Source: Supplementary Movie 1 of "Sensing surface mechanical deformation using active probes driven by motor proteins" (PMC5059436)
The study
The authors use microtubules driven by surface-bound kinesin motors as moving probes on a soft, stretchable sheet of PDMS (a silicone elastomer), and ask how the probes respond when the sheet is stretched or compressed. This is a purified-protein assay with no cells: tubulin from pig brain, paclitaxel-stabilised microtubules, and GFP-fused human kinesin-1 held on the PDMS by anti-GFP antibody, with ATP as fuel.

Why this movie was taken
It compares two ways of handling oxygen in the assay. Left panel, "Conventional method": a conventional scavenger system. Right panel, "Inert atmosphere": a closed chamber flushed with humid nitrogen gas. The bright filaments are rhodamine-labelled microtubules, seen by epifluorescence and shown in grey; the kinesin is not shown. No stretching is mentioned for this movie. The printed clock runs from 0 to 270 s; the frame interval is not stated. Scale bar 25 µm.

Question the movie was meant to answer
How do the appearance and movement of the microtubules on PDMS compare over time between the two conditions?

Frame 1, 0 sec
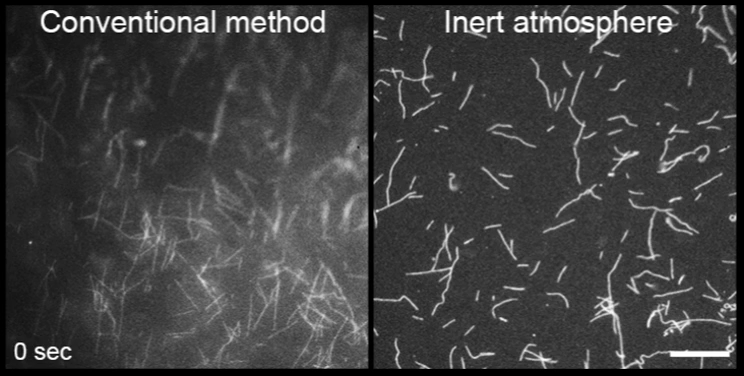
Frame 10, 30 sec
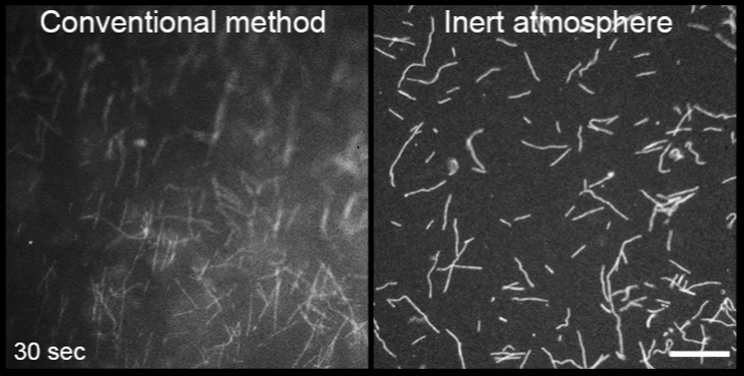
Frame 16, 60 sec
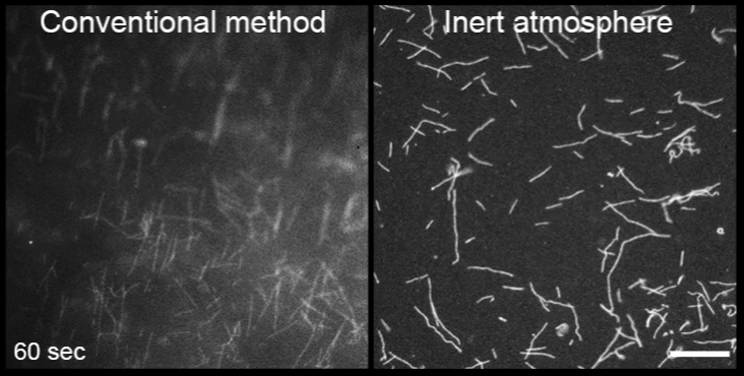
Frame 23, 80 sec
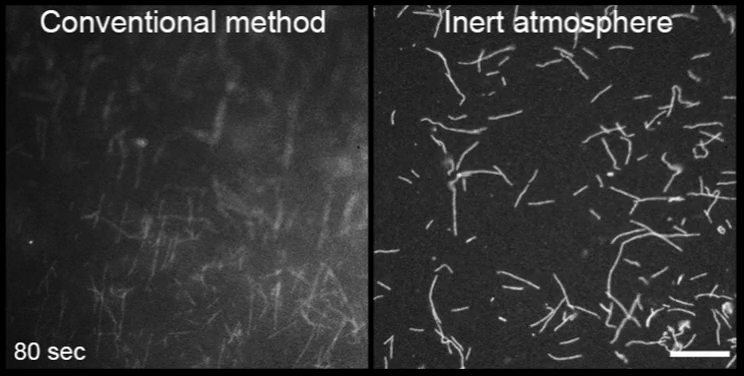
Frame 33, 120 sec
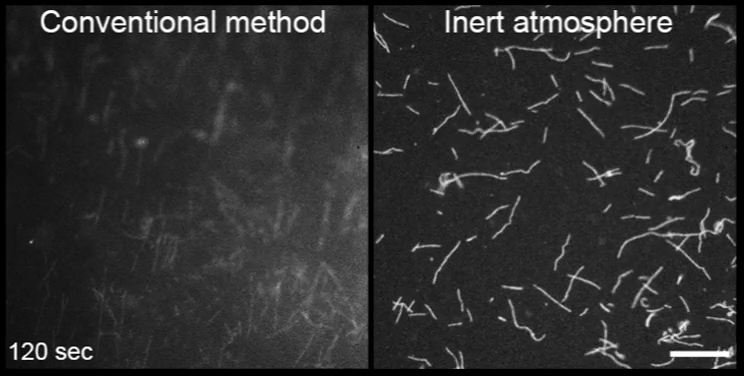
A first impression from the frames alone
Short immobile microtubule pieces lie at the centres of stars, bundles and tangles and are left behind when gliders disperse. The frames show a short rod near the base of the early star. It stays in place after the long filaments glide away, up to the last frames. A bright segment under the horizontal bundle at about 80 s is also left as an isolated fixed rod from about 150 s, and a bent bright piece in the lower-right crowd keeps its place throughout. My inference is that these pieces deflect or catch fronts and so decide where tangles form. They could instead be debris left by breakage inside tangles. Either reading means that local stuck sites, as well as random collisions, shape the pattern even under nitrogen.

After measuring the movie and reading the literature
Stuck microtubule rods show no detected tangle excess
In one movie, seven short and unusually bright microtubule rods stay nearly in place while neighbours glide past, and tangles were not measurably commoner around stuck pieces than around nearby positions.

Two tests come first as missing. No single-encounter analysis could be made: at 10 s per image only 10 turns near rods were measurable. And nothing here reveals the rods' composition. What follows is about one field of one movie.

Most microtubules in the nitrogen panel glide at about 0.42 um/s, but 57 of 479 links moved less than a pixel, with few between. The first reader's stuck pieces are there. The star rod outlasts its star; the bundle rod was lying there in frame 1, before filaments gathered on it, and was later bare; the bent crowd piece persists until part of it goes near the end. Rods of the same kind lie in open areas too.

Seven are isolated enough to measure. All seven are at or above the 97th percentile of glider brightness. Five of seven are measurable in frame 1, four of them already bright, the fifth at 1.01 times the glider median. Being still probably does not explain it: glider pixels lit for three frames have the same median as newly lit ones, although their upper tail is slightly brighter. Small bundles or aggregates are therefore likely, by inference. 'Immobile' needs care: of four rods corrected for drift, one is fixed, one creeps 8 px along its axis, and two move 2-3 px, near the limit of confidence.

The claim that these pieces decide where tangles form is not supported. Over 11 pieces, mean junction counts equal those at phantom rods nearby (1.398 vs 1.399 per frame; many-junction frames 0.197 vs 0.203). Contact and dwell at seven isolated rods do not differ significantly from empty positions. Outside the lower right, 1 of 18 hubs lies near a rod.

Several results point the other way. In the lower right 9 of 19 hubs lie near a rod, in 18% of the area. A touch measure is higher at real pieces (0.571 vs 0.460, p 0.0096), and 7 of 11 pieces exceed over half of their phantoms in junctions. Field-wide, junctions are 1.35 times chance (p 0.08). Sharp turns are 2 of 10 near rods, 6% of 329 elsewhere. I attribute these to self-made junctions, halos and crowding, but only the first and last were partly controlled. Average effects above about 17-30% would have been seen; smaller ones, or effects at single rods, remain possible.

Fixed bright objects appear in 2 of 2 stretch movies, rods in 1. The source passages and figures I looked at do not discuss them. Pinning is known (PMC9719553). The residue is modest: bright stuck rods, one of which creeps.

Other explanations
1. Rods catch fronts and set tangle sites (first reader). For: bundle rod present before its bundle; 9 of 19 lower-right hubs lie within 12 px of a rod, in a zone that is 18% of that area, and at the stricter hub threshold 5 of 7; touch 1.24x, p 0.0096; turns >30 degrees 20% of 10 near rods vs 6% of 329 away. Against: outside the lower right only 1 of 18 hubs (0 of 4 strict) lies near a rod; junction and hub measures are equal to phantoms. I infer that the raw hub excess comes from junctions made with the rod itself and from crowding, and that touch is inflated by rod halos and compound pieces; the halo bias was not itself measured, though the shell test on isolated rods found no significant excess. Major role 20%; a small role is open, 35%.
2. Debris broken off during the movie. Against: 5 of 7 rods measurable in frame 1, and rods are brighter than gliders. For: piece count rises slightly, 18 to 20; two of seven rods, including the star rod, are not measurable at the start. 12%.
3. Antiparallel bundles pulled both ways. For: 7 of 7 bright; one clear axial creeper of four corrected. Against: no polarity data; one of four exactly fixed; the creeper is among the dimmest and read 1.01x at first; some rods are wider than gliders, as aggregates could be. 13%.
4. Display artefact. Against: glider-track pixels lit three frames running have the same median as newly lit ones, 1.08. For: their upper tail is slightly higher (99th percentile 1.74 vs 1.58), and three frames is much shorter than a rod's stay. 5%.

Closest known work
Nearest opened: PMC9719553 (passages): gliding microtubules pin on obstacles, most probably a defective kinesin or dust, then bend and break. Same: stuck sites in kinesin gliding assays. Differs: pins moving filaments' tips. Left as new, from the passages read: bright, persistent rods in this movie, one creeping, and a phantom-rod test of hubs.
PMC5175155 (opened, passages): more pinned microtubules attributed to inactive motors; protofilament bundles. Differs: no test of hubs in the passages read.
PMC6200392 (not opened, search opening only): stalling in antiparallel pairs with PRC1 and Kif4A; a lead for rival 3 only.
PMC5059436 (source, opened): pausing probability only.

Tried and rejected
Ring maps at 4-14 px (10 pieces): occupancy, junction and dwell ratios 1.00, 1.06, 0.95 against local shifts (p 0.51, 0.33, 0.65); 1.11, 1.35, 1.07 against field-wide placement (p 0.14, 0.08, 0.32), the 1.35 being the least favourable to my reading. Raw hub counts: not used as evidence of seeding because a rod makes its own junctions. Touch fraction: positive, p 0.0096, discounted on an inferred halo bias. Turning: n = 10, two sharp turns, in the reader's direction. Conventional panel: not used as a control, as its contrast fades.

